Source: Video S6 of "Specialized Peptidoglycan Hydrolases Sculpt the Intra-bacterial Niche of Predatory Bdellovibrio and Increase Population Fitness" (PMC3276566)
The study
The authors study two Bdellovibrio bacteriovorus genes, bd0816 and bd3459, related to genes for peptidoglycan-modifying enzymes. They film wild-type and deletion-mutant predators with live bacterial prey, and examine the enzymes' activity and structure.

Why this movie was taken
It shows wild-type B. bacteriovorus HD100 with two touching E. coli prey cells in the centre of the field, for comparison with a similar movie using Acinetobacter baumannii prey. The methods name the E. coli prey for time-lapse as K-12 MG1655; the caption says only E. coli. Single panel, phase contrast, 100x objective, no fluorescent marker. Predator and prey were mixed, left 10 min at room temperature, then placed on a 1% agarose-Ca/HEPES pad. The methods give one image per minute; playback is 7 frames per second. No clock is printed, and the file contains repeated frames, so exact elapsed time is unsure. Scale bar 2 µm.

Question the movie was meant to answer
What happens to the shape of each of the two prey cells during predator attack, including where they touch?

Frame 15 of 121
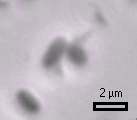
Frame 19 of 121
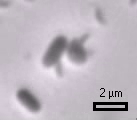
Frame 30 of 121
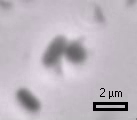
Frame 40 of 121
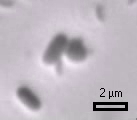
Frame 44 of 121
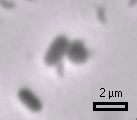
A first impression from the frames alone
A second predator appears to go into a prey cell that is already rounding. Seen: the shorter predator disappears by about frame 15 and the partner is a broad oval by frame 19. The other predator's projection then shortens through frames 19, 25 and 28 to a small corner at frame 40, where the other prey's predator is sharp and full length. Known: prey rounding is reported to limit further entry by other predators. Inference: a predator attached before rounding may be past the point where rounding stops it, so exclusion may act on attachment or pore formation rather than on a predator already entering. Detachment or tilting of either predator could look the same.

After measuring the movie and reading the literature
Two predators enter one prey, slightly staggered
In one E. coli cell, two Bdellovibrio appear to go in one just after the other while the cell rounds up, a minority outcome that the source paper already counts and shows in other movies.

What cannot be shown comes first: no label marks the predators, so two cells inside one prey are inferred from the loss of both outside parts, in 1 prey cell.

That loss is clear. The file repeats each image about 3.4 times, leaving about 35 exposures at nominally one per minute. The short predator shrinks over exposures 1-5 and is gone. The long one starts to shorten near exposure 3, when the first is about half in, and is down to a small corner by exposure 9-10, frames 36-40. Three sharp frames give at least 1.81, 1.09 and 0.60 um. The neighbouring prey's predator keeps its outside area until its own prey is entered near exposure 20. The partner's length/width falls from 2.17 to about 1.2 during both entries. The observation holds, except that the entries overlap. Against it, a corner remains at the entry site to the end, so a predator left partly outside is possible.

In the three comparison movies the second predator enters in 2 of 3. In S9 it follows the first. In S8 both enter together; one was measured and the other, missed by my measure, seen by eye. In S7 it stays out to the end of filming. These are chosen examples and give no rate.

The first reader's inference is not supported. It takes entry into a rounding cell as special, but the authors never saw wild type enter before rounding began, on average 2.3 min earlier. It suggests that attachment before rounding may carry a predator past exclusion. In S7 the second predator sat on the rod-shaped prey from the start and was still out about 18 exposures after the first went in, and in 73.8% of 42 wild-type cases with two attached predators only one entered. In S9 a second predator began visible entry after its prey was round. S7's prey was less round than S9's, so shape alone does not sort these two cells, but one movie each proves nothing about cause. An unseen step such as pore formation remains untested.

The event is in print. The paper counts synchronous (16.7%) and tailgating (9.5%) entries for wild type, plots them in Fig 4 and films them in S8 and S9. Its Discussion proposes a softened wall to explain why second predators usually fail. Figs 2, 3, S1, S2, S4 and S6 add timing and shape but not this cell. What is new is only that S6, shown for another purpose, holds one more probable case. Verdict: real, ordinary, already reported.

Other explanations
Probabilities are for what happened to the two predators; they sum with the 85% above to 100%.
Second predator tilted or left partly outside (about 7%): for, the corner that stays to frame 121; against, steady shortening, sharp-frame agreement, no re-emergence.
Second predator detached (about 3%): against, stub shortens over about 6 exposures while still joined to prey.
First predator detached, only one entered (about 3%): against, progressive shortening with simultaneous rounding.
Focus or repeated-frame artefact (about 2%): against, sharp-frame comparison and unchanged neighbour; for, e4 is distorted by focus.
Separate question, the mechanism of exclusion. 'Attachment before rounding lets a predator past' (about 5%): against, S7 and the 73.8%. 'Some unseen commitment step before entry' (untested): neither supported nor excluded. 'Wall softening lowers the odds' (paper's proposal): compatible with S7, S8 and S9, also not tested here.

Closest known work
Nearest: PMC3276566 (source, opened): same strain, prey and event, counted (synchronous and tailgating, 26.2% of 42 together) and filmed in S8 and S9. Left as new: only that S6 holds an unmentioned example whose two entries overlap in part.
PMC4686830 (opened at passages): rounding as occupancy signal against multiple entry; no timing of a second predator in those passages.
PMC10482364 (review, opened at passages): same statement.
PMC10127604 (opened at passages): second invasion only as speculation about septate prey.
PMC10294633 (opened at passages): no double entry in the passages seen.
PMC10769870 (opened): search words not found.
The source's ref 17 on rarity of double invasion was not found as an open paper and not read.

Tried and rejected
Radial tip finder failed on S7 (threshold and clipping); replaced by outside dark area. Line path for the left prey's predator missed it as it swung; replaced by an area box. First shape fit crashed at e18; a second covers e0-e34 but mis-splits the pair at e1 and e3 (R 2.75, 2.38), so a check is used there. S8 area box missed the lower predator (0.00-0.11 throughout), which is therefore judged by eye: visible to about e15 and gone by e17. S8's right predator gives a noisy trace before entry (0.11-0.30). S7 values at e3, e5, e16 are raised by passing swimmers. S9 shape at e0-e1 is off-centre. S7 filming ends at e33, so a later entry cannot be excluded. No double-mutant movie was opened.

